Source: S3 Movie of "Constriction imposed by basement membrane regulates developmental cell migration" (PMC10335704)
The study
The authors ask whether the stiffness of the basement membrane that encases the Drosophila egg chamber matters for border cells, a group of anterior follicle cells that migrate between the nurse cells. They alter basement membrane components and film dissected, cultured egg chambers live.

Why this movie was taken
It compares a control (top, tslGFP/tjGal4) with an egg chamber overexpressing mCherry-tagged EHBP1 in all follicle cells (bottom, tslGFP/tj>EHBP1mCh), a treatment reported earlier to increase collagen IV fibril deposition and basement membrane stiffness. Green: tslGFP, marking border cells and a group of posterior follicle cells. Red (bottom only): EHBP1mCh, in follicle cells; the driver is also active in border cells. Anterior appears to be left, the posterior GFP cells being at right. Confocal imaging; the printed clock runs from 00:00 to 03:21 h over 68 frames, about 3 min apart. The top panel is blank in the last frame. Scale bars 20 µm.

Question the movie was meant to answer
Does overexpressing EHBP1mCh in all follicle cells affect border cell migration, and if so how?

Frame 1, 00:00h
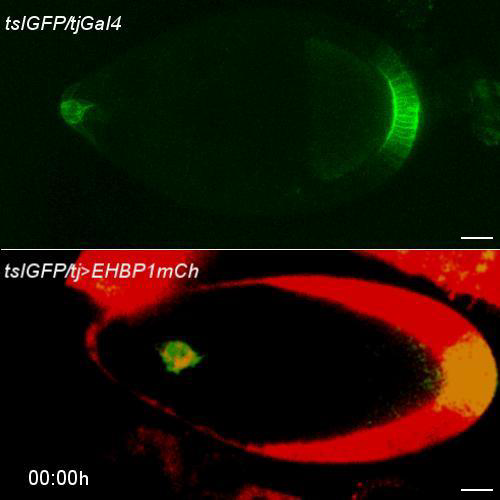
Each egg chamber is at about stage 9, with nurse cells filling the unlabelled anterior and the oocyte behind them, all wrapped by follicle epithelium with its basement membrane on the outside. The EHBP1mCh signal outlines that epithelium, thin where cells flatten over the nurse cells and thick where columnar cells cover the oocyte, though saturation exaggerates the thickness.

From other work, polar cells recruit neighbouring anterior follicle cells through JAK/STAT signalling. The resulting border cell cluster squeezes between nurse cells toward growth factors from the oocyte, gripping nurse cells through E-cadherin. The cluster does not crawl on the basement membrane, so a stiffer one would probably act indirectly, by changing how tightly the nurse cells are confined and resist being parted. Because EHBP1mCh is also in the border cells, a direct effect on them remains possible.

The control cluster is still seated at the anterior tip, but it extends a tapered protrusion between the nurse cells, so it is polarised and probably about to detach. The EHBP1 cluster has already delaminated and sits roughly 50 µm inside, compact, with short protrusions at both front and rear. Detachment is therefore possible with EHBP1 overexpressed, but the unequal starts mean the fair comparison is migration speed, not position.

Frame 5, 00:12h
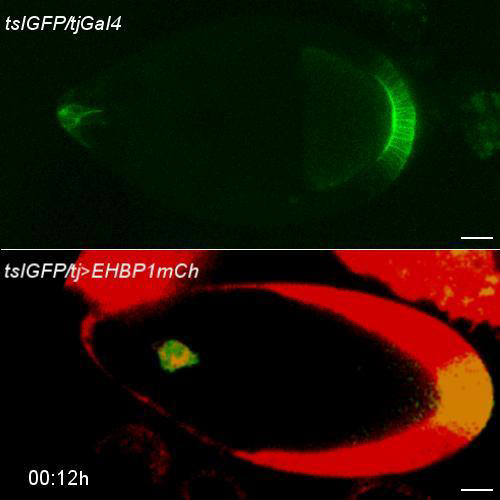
The control cluster is building its lead rather than moving: one border cell pushes its protrusion about 7 µm deeper between the nurse cells, allowing for chamber drift, while the cluster body stays at the anterior tip and becomes more tapered toward the front. In other work, guidance receptors (PVR and EGFR) activate Rac locally to drive such actin-rich protrusions, and E-cadherin lets them grip nurse cells. Here the protrusion is probably gaining hold, but the rear has not yet let go of the epithelium.

The EHBP1 cluster makes no measurable headway. It keeps its distance from the anterior end while the whole chamber shifts and tilts. Its front lobe loses a fine tip and turns blunt, yet a fine process persists at the rear and the cluster stays elongated, so its cells are trimming their edges rather than rounding up. A migrating cluster often covers several micrometres in this time in other studies, so this may be early slowing. However, normal clusters also pause, and 12 minutes cannot separate a pause from greater resistance by confined nurse cells or a defect within the border cells.

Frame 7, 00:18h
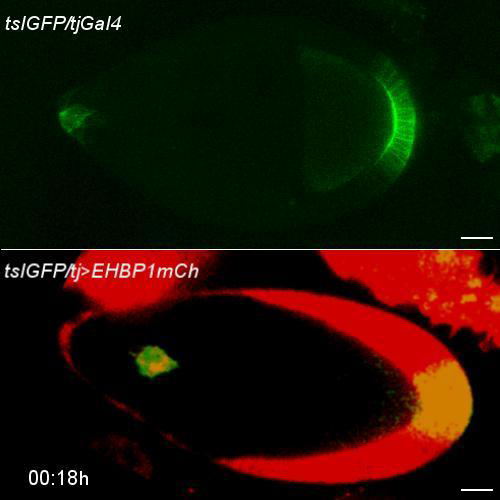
The control cluster's lead protrusion did not hold. Over six minutes the long, thin extension shortens by roughly 6 µm into a broader, fainter wedge, while the cluster body stays seated at the anterior tip. This weakens my earlier suggestion that the protrusion was gaining hold. The border cell probably withdrew it before the rear released, although part of it may have left the focal plane. In other work, border cells extend and retract such protrusions repeatedly, and one becomes productive only when E-cadherin adhesion to nurse cells and actomyosin pulling reinforce it.

The EHBP1 cluster again makes no measurable headway: the whole chamber drifts about 14 µm and carries the cluster along, leaving its distance to both chamber ends nearly unchanged. Yet its front regains a short point and a fine process persists at the rear, so its cells are still remodelling their edges. Protrusion without translocation fits resistance from the nurse cells, weak traction or an ordinary pause. With neither cluster advancing, this interval does not yet distinguish the genotypes.

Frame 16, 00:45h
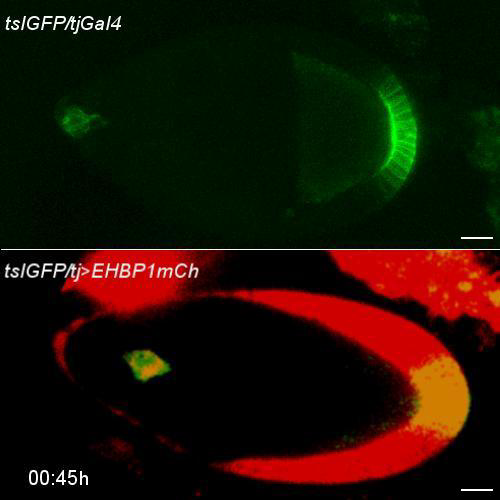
The control cluster makes a second attempt at leaving. In the later part of the interval, a border cell re-extends a slender, apparently branched protrusion between the nurse cells, about 5 µm beyond the earlier tip. The body behind it rounds up and shifts inward by only about 3 µm, leaving faint GFP at the anterior tip. Detachment has probably begun, with actomyosin contraction drawing in the body, but release is not clear. The oocyte's anterior edge also moves forward by about 5 µm, consistent with growth or a focal shift.

The EHBP1 cluster remains stalled. Its body moves back only with the chamber's anterior end, so it gains no measurable ground, while its outline becomes diamond-shaped with a pointed front and broad rear corner. In other studies, a cluster often covers 10 µm or more in 27 minutes, so a brief pause is now less likely. Nurse-cell resistance, weak traction or poorly focused protrusion could all explain reshaping without travel.

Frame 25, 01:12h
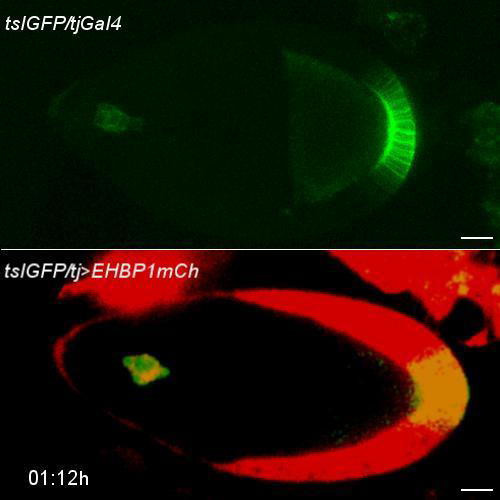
The control cluster has now detached and entered productive migration, confirming that the second attempt succeeded. Its body travels about 22 µm in 27 minutes, barely moving at first and fastest in the last 6 to 10 minutes, when it exceeds 1 µm/min. A dark gap now separates it from the faint GFP-positive cells left at the anterior tip. The slow start and later acceleration fit a rear anchor that had to be released before front traction, probably through E-cadherin on nurse cells, could move the whole group. One leading protrusion persists as the body follows, so protrusion and translocation are now coupled.

The EHBP1 cluster makes no measurable headway. Its cells round off their corners into knob-like lobes at both rear and front, so its one pointed lead becomes blunt. Because it is already free of the epithelium, failed detachment cannot explain this stall. Greater nurse-cell resistance within a stiffer casing remains plausible, but so does a direct effect of EHBP1 on border cell traction or polarity. This is the first clear difference between the two chambers.

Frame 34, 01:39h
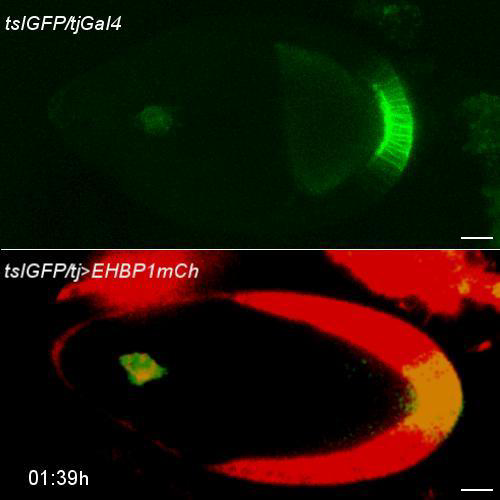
The control cluster migrates fast and then slows. It covers about 28 µm in 27 minutes, exceeding 1.5 µm/min for the first 12 minutes and dropping below 0.5 µm/min in the last 9. The slowing follows a change at the front: by 01:27 the border cells have pulled in their long leading protrusion and a slender process trails behind, and after that they form only short front lobes as the group rounds up, now nearly halfway to the oocyte. In other work, protrusions drive a fast running mode, while a cluster in rotating mode makes little forward progress (PMC5382290). This could be such a switch or a simple pause, since single cells cannot be followed here to show rotation.

The EHBP1 cluster still gains no measurable ground on the chamber's anterior end. Its cells flatten the rear knob into a diamond outline with a frayed front corner, but they do not change places: the EHBP1mCh-rich part of the group keeps the same position within it, so the cluster is neither running nor visibly tumbling. The control has overtaken it despite starting roughly 50 µm behind. That argues against an ordinary pause, but cannot separate nurse-cell resistance from a border cell-autonomous effect.

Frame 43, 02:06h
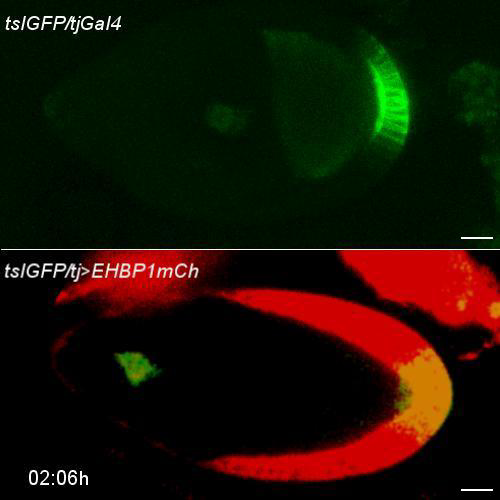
The control cluster was only pausing and now resumes fast migration. After moving slowly for the first several minutes, it covers about 48 µm relative to the chamber's anterior end, mostly at roughly 2 µm/min. The border cells now lie close to the oocyte, with a broad, faint lobe extending toward it, so front-directed traction is probably still coupled to body movement. This weakens my suggestion of a lasting switch away from leader-driven migration. Their GFP keeps dimming while posterior follicle cells stay bright. The decline has been gradual since detachment and recurs in control recordings from the same study, so falling reporter, bleaching or a deeper path through the tissue are all possible, and fine protrusions may be missed.

The EHBP1 cluster still gains no ground. It shifts 3–4 µm toward the anterior while the chamber's posterior end comes forward by about 6 µm, so the whole chamber appears shorter. This, with the dimming of EHBP1mCh in the anterior follicle cells, suggests tilt or focus change rather than active retreat. Its cells change from a diamond to a triangular outline and the front corner frays. The control has crossed much of the nurse cell compartment during this stall, so the defect is in net advance, not simply in detachment or protrusion. Stiffer confinement and a border cell-autonomous effect both remain possible.

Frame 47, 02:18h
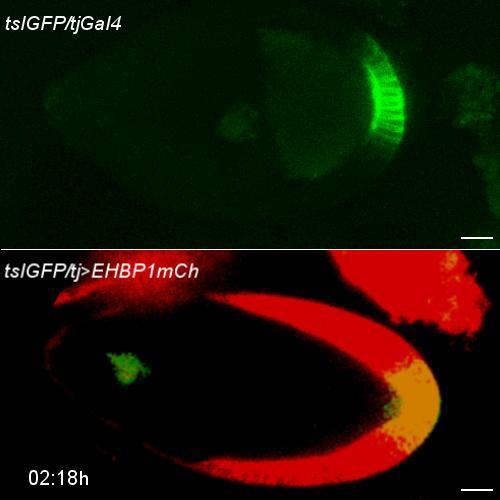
The control cluster is still closing on the oocyte but slowing. It covers about 8–9 µm in 12 minutes, at roughly 1 µm/min for the first half and with little measurable advance afterwards. Its border cells replace the single broad front lobe with two short knobs, both facing the oocyte, so the cluster keeps a polarised front even as it slows. The gap to the oocyte narrows to roughly 10 µm or less, partly because the oocyte's front edge also comes forward. The border cells may be meeting tighter nurse cell–oocyte junctions or a flatter guidance gradient near the source, but they have paused before.

The EHBP1 cluster stays stalled: its roughly 5 µm backward shift lies between the drifts of the chamber's two ends. Its triangular outline becomes ragged, with a slender process toward the anterior and a small lobe toward the oocyte. Its cells may therefore be protruding in opposing directions, through weakened front–rear polarity or by probing for room between resistant nurse cells, although the fading GFP alone could make the edge look ragged.

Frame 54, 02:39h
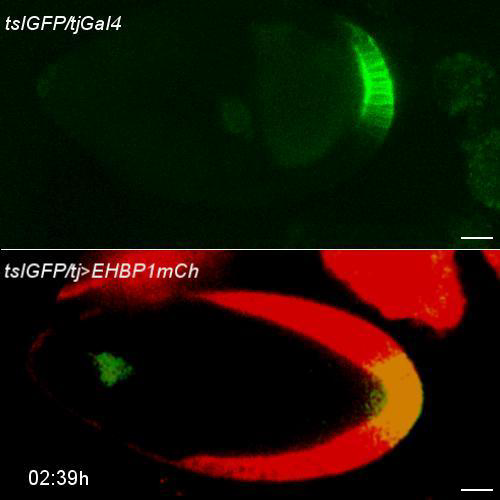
The control cluster has all but stopped in front of the oocyte. Its border cells gain only about 3 µm on the chamber in 21 minutes, far below their earlier 2 µm/min. The gap narrows from about 11 to 7 µm mainly because the chamber's posterior end and the oocyte's front edge come forward together. The cells pull in their two front knobs and stay compact and rounded, until a faint, short process points obliquely toward the oocyte at the end. This fits arrival at the oocyte boundary better than the mid-route pauses. Guidance probably gives little further direction this close to its source, but contact with the oocyte is not seen.

The EHBP1 cluster still makes no measurable headway, because its backward shift of about 10 µm matches the drift of both chamber ends. Its ragged outline persists through most of the interval and then fills in to a triangle, with a blunt corner toward the oocyte and a slender anterior process. Its GFP brightens slightly as this happens, so a focus change could explain part of it. Weak traction, disturbed polarity and resistance from nurse cells all remain possible.

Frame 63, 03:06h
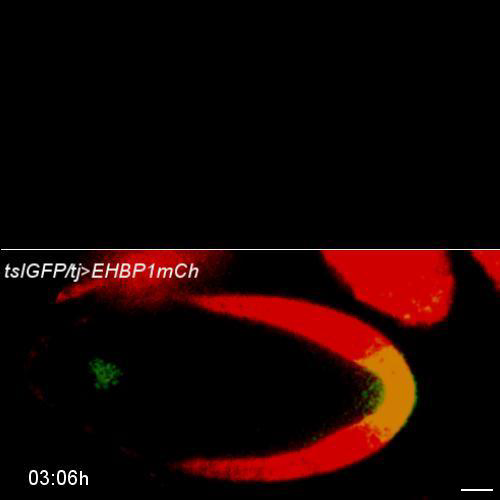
The EHBP1 cluster remains stalled, and its border cells can no longer be read for polarity. Its backward shift of about 5 µm matches the forward drift of the chamber's posterior end, so it gains no ground on the oocyte. Over 27 minutes the triangular outline, the slender anterior process and the blunt corner toward the oocyte give way to a smaller, rounder, speckled group. Withdrawn protrusions could do this, but the GFP dims along with the EHBP1mCh of the anterior follicle cells, so loss of focus or bleaching is at least as likely.

In wild type, border cells stay roughly level with the front edge of the outer, columnar follicle cells during stage 9, and clusters behind it are scored as delayed (PMC8547955). Here the cluster's front lags that edge by about 40 µm, supporting a true delay without relying on the control. The columnar edge itself has not drawn back measurably since early in the movie, so the lag does not come from follicle cells leaving the cluster behind. Either their rearward shift is slowed too or development of the whole chamber has stalled. Chamber-wide arrest therefore joins stiffer confinement and a border cell-autonomous defect. The control recording has ended, so its contact with the oocyte remains unconfirmed.

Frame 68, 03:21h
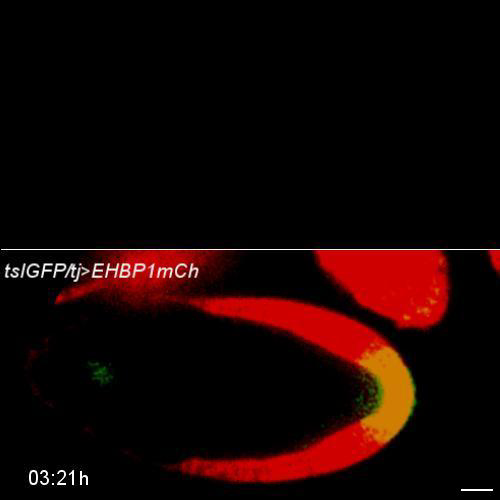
The EHBP1 cluster ends the recording still stalled. The border cells lie just under 50 µm behind the chamber's anterior end, slightly less than the roughly 60 µm at which they began, and they gain nothing on the oocyte over these 15 minutes. Their apparent slip of 1–3 µm toward the anterior is probably not real backward movement, because their GFP is faint and fluctuates from frame to frame while the group seems to shrink. The longer-term loss is also doubtful: the chamber's visible length has shortened by about as much since mid-movie while the distance to the posterior end has hardly changed, which tilt could produce. The fading leaves the cells' final shape unreadable.

Across the movie, the control cluster detached later yet crossed most of the nurse cell compartment, whereas the EHBP1 cluster kept reshaping its edges without net travel. Overexpression is therefore associated here with severely slowed migration after delamination. Stiffer basement membrane squeezing the nurse cells together could explain it, but so could EHBP1 acting inside border cells or arrest of the whole chamber. This single pair cannot decide; expressing EHBP1 only in the border cells, or only in the surrounding epithelium, would help separate them.

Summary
Border cells leave the anterior follicle epithelium as a cluster and squeeze between nurse cells toward the oocyte. In other work, oocyte-derived guidance signals direct them and E-cadherin on nurse cells gives them grip. The basement membrane lies outside, so its stiffness could act indirectly through confinement of the nurse cells.

The control cluster first failed: its protrusion lengthened by 00:12 and shrank by 00:18. A second protrusion preceded detachment, which was clear by 01:12. The cluster then travelled in bursts of up to about 2 µm/min, slowed between 01:27 and 01:39 after pulling in its leading protrusion, and came almost to rest about 7 µm from the oocyte by 02:39, having covered roughly 110 µm. Contact with the oocyte was not seen.

The EHBP1-overexpressing cluster had already delaminated at 00:00, about 60 µm inside. Its cells kept reshaping their edges, but drift and tilt of the chamber accounted for their displacement. Through 03:21 they made no measurable advance, fading toward the end.

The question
In this pair, yes: EHBP1mCh overexpression accompanies a near-complete stall after delamination. Between 00:45 and 02:39 the control border cells average about 1 µm/min relative to the anterior end, while the EHBP1 border cells gain nothing; 00:00, 01:39 and 02:39 show the control overtaking despite its later start. This control is fast: controls in the study's other movies average nearer 0.5 µm/min, but they too progress steadily. The EHBP1 cluster also lags the columnar follicle cell edge, with which wild-type clusters stay level (PMC8547955).

The movie answers partly. It is one chamber of each genotype, at unequal starting positions, and detachment was not filmed with EHBP1. Stiffness is not measured and the driver is active in border cells, so the movie cannot assign the cause to the basement membrane. In the study's S4 movie EHBP1mCh is driven in mid-region follicle cells and is not evident in the border cells; that cluster moves more slowly than its control and is still short of the oocyte at 6 h. This hints at an effect from outside the cluster, again in one chamber.

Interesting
1. The EHBP1 border cells reshape their edges without travelling or tumbling: the EHBP1mCh-rich part of the cluster keeps its place for about 1 h 50 min, although clusters in other work alternate running with rotation (PMC5382290). They may lack traction, or nurse cells may resist being parted. The stall is fairly certain, its cause is not. Imaging F-actin, myosin and a Rac activity sensor with nurse cell membranes labelled would help, as would softening the basement membrane with collagenase.

2. The columnar follicle cell edge in the EHBP1 chamber does not retreat measurably from 00:18 to 03:21. Stiffer matrix could slow the epithelium as well as the border cells, or the cultured chamber may have stopped developing. Confidence is moderate, since only one side is clear and the chamber tilts. Following the edge and oocyte growth in several chambers would separate these. The fading of EHBP1mCh in the border cells is no sign that they alone lose it, because anterior follicle cells dim at the same time.

3. The control oocyte lengthens by roughly 13 µm, mostly before 01:39, while the chamber's length hardly changes. Growth at the nurse cells' expense would shorten the border cells' route and could alter their packing. Confidence is moderate, since chamber tilt could contribute; volumetric imaging with membrane labels would test it.

